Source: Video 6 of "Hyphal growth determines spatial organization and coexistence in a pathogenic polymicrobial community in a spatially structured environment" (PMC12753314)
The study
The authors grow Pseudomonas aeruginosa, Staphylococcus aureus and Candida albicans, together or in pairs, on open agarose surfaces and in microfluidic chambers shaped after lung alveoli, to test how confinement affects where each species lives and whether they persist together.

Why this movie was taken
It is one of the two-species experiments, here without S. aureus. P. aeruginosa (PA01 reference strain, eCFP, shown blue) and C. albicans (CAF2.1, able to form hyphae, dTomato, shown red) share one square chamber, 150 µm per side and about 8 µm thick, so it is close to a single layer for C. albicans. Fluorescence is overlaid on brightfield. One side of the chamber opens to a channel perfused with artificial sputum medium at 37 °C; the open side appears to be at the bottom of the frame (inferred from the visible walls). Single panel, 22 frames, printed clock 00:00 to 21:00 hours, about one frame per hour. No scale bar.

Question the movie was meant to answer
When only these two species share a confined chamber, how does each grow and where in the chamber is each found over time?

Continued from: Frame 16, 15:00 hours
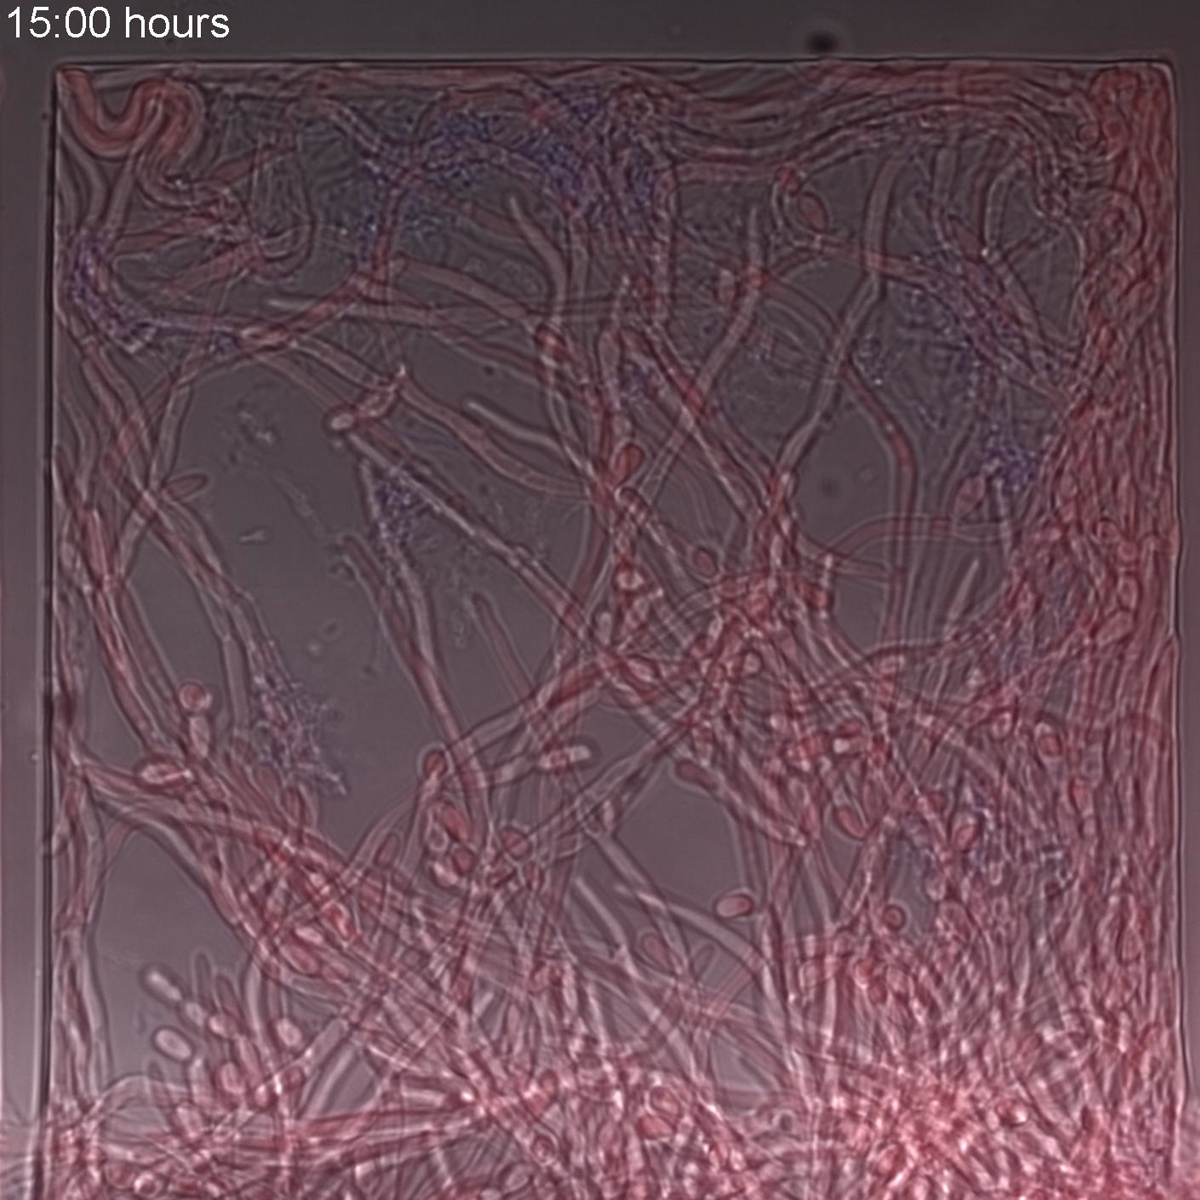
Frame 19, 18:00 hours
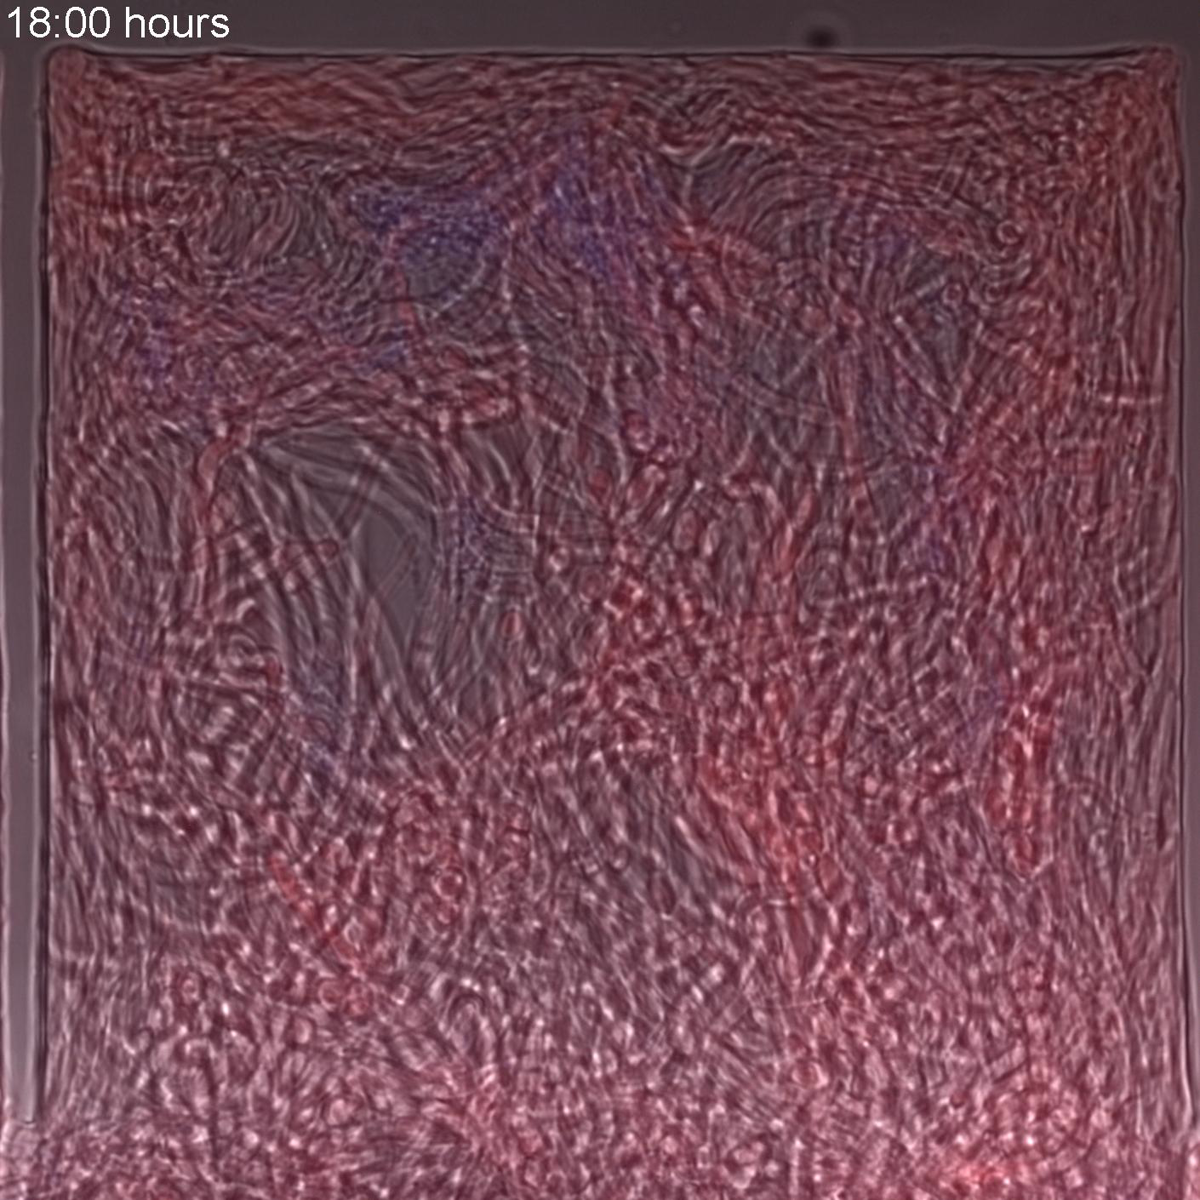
*C. albicans* now fills nearly the whole chamber, and its growth has become a mechanical force. Open spaces near the mouth close first, then the small central one between 17:00 and 18:00; only a pocket toward one side remains, already crossed by parallel hyphae. The side wall lined by the thickest fungal bundles yields first, and after 16:00 the opposite wall and the closed end, especially its corners, follow; by 18:00 each has moved outward by roughly 0.5–1 µm. This probably reflects turgor-driven extension and branching deforming the elastic chamber, although focus could contribute. Overlapping shafts suggest stacking in depth, perhaps with a lifted roof. The packed mat also starts to slide: between 17:00 and 18:00 its fungus-rich side moves toward the opening by about 4–5 µm.

*P. aeruginosa* survives as compressed eCFP-positive pockets, strongest near the closed end. There, a thickening fungal band along the wall appears to push the main pocket about 8 µm inward, so even the bacteria's original stronghold is being taken. The bacterial cluster in the fungus-rich side nearer the opening almost disappears, through displacement or burial under hyphae. Killing cannot be judged, but crowding alone could explain this pattern.

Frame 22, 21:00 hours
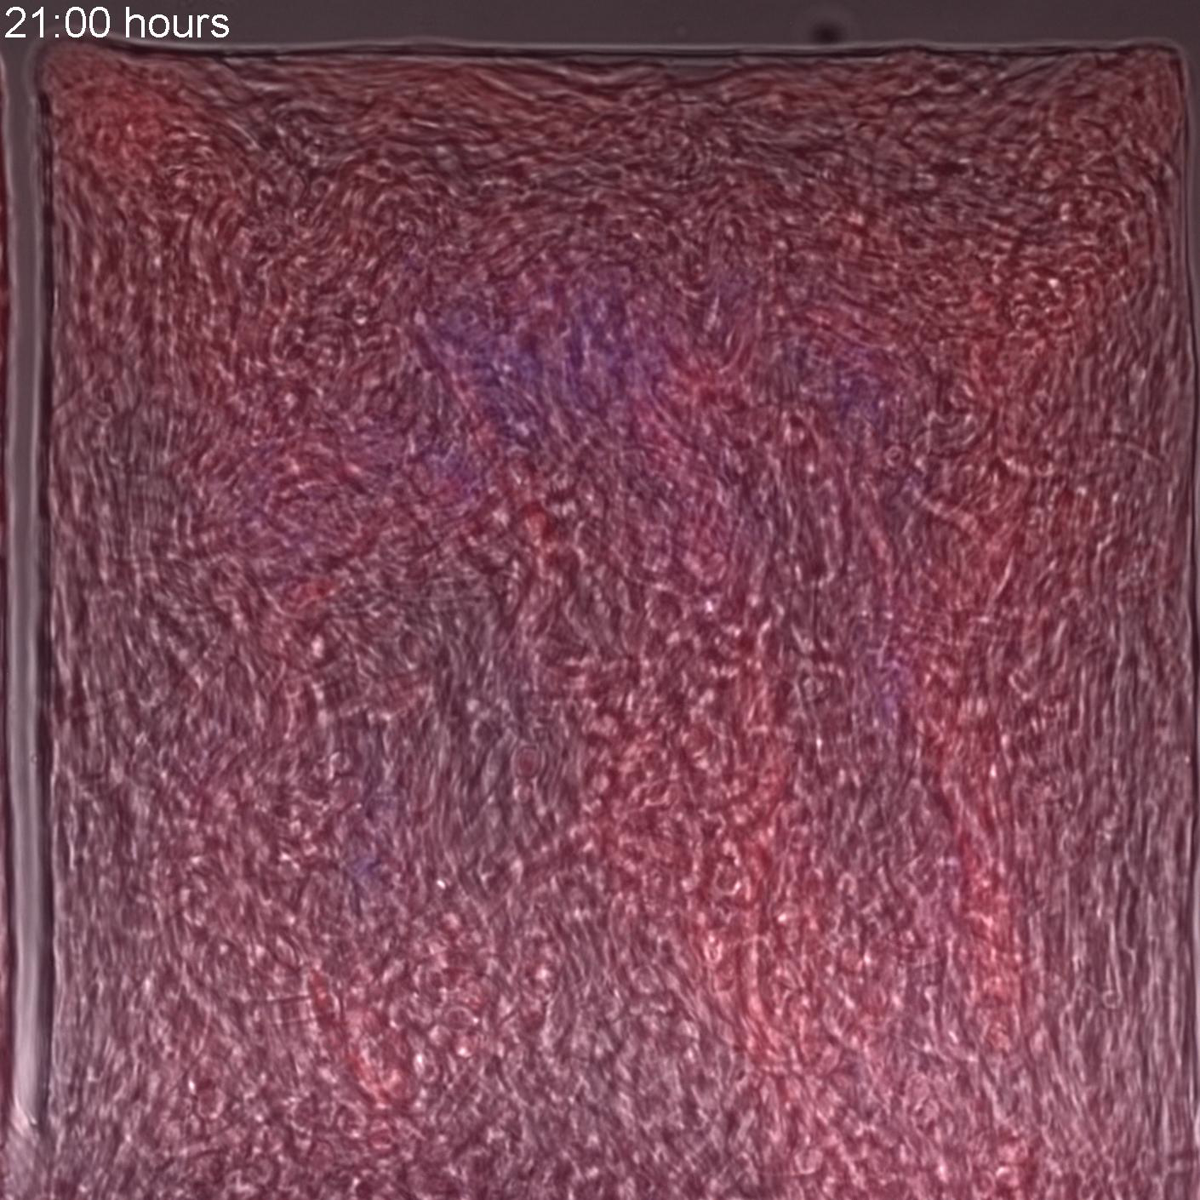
*C. albicans* has become a confined mat that pushes itself toward the opening, the only low-resistance way out. With the last pocket filled by about 20:00, new growth must stack, deform the walls or displace older cells. dTomato streaks and eCFP patches across most of the chamber shift about 20 µm toward the mouth in three hours, and the flow quickens from about 6 to 8 µm per hour. Cells nearest the mouth are therefore probably being extruded. In the last two hours most of that speed is gained within about 25 µm of the closed end, and the rest of the mat slides almost as one block. Visible in-plane expansion is thus concentrated in the thickening fungal band behind the bacteria, far from the medium supply; growth nearer the mouth could be hidden by stacking. The side walls bulge about half a micrometre more, and the closed-end wall slightly.

*P. aeruginosa* persists, but its main eCFP-positive island is carried passively away from its original stronghold. Coexistence to 21:00 is therefore clear, with the fungus dominant and the bacteria enclosed within it; if this flow continued, they could eventually be expelled without being killed. Whether they still divide or are protected there cannot be judged.

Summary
Two different growth modes compete for one dead-end space. *P. aeruginosa* starts as many scattered rods, densest at the closed end (00:00), and divides mostly in place into clusters and chains by 06:00; its spread stalls after about 07:00. *C. albicans* loses both founding yeast from view by 01:00, then enters as hyphae from just outside the opening, starting around 03:00. Tip extension at roughly 25–30 µm per hour lets the fungus cross the chamber by 09:00, running through and around the bacteria. Branching and further entry add tips (12:00), lateral yeast appear on the hyphae (13:00–15:00), and the network then closes nearly all remaining space by 18:00 and the last pocket by about 20:00. Walls first turn and buckle the hyphae, then bulge by about a micrometre themselves. Finally the packed mat slides toward the opening, about 20 µm between 18:00 and 21:00, carrying eCFP-positive bacterial pockets with it. Local bacterial growth thus gives way to transport by fungal expansion, probably driven by turgor.

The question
For this chamber, the movie answers clearly where each species is found, and only partly how *P. aeruginosa* fares. *C. albicans* invades from the opening as hyphae (06:00), thickens there and along one side wall (12:00, 15:00), and fills the chamber by 21:00. *P. aeruginosa* grows as clusters, mainly toward the closed end (06:00), is compressed between shafts (15:00), and persists as enclosed pockets pushed toward mid-chamber (21:00). Both are present throughout after fungal re-entry. Bacterial growth or viability late on cannot be judged, because eCFP is weak and may be hidden by fungus.

Companion movies show that this outcome is not fixed by the pairing. A *mexT*-mutant *P. aeruginosa* chamber (SI Video 7) starts with dozens of yeast that germinate in place, yet its bacteria spread widely and hold much of the closed end by 17:00. Strain, seeding and reporter display all differ, so competition, inhibition and chance cannot be separated without single-species controls and replicates.

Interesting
1. Yeast appear within an expanding hyphal network (13:00–15:00). Some clearly bud in place at septal junctions, so they are lateral yeast that could seed new sites; what triggers them is unknown. Lineage tracking at minute intervals, a yeast-phase reporter and mutants in lateral-yeast regulators such as *PES1* would test this.

2. The fungal mat carries bacteria, and its visible expansion comes mostly from the band at the closed end, where medium should arrive last. The main eCFP pocket lies roughly 27 µm farther from the closed end at 21:00 than at 15:00, if it is the same pocket. With *S. aureus* instead (SI Video 5), the fungus also builds a band behind a bacterial pocket, which shifts about 11 µm mouthward between 15:00 and 19:00, so the transport does not need *P. aeruginosa*. Bead tracking, depth imaging and stiffer chambers would test where the push arises.

3. *P. aeruginosa* forms long chains and loops (03:00–06:00) before hyphae reach most of them. In the *mexT*-mutant chamber, rods seen at 03:00–05:00 are mostly single with a few short chains, although hyphae are plentiful, so fungal contact is not an obvious cause. Incomplete separation or impaired division, or a strain difference, could explain it; the shapes are clear, the cause unknown. Membrane and FtsZ imaging, with bacteria-only and open-surface controls, would separate these.

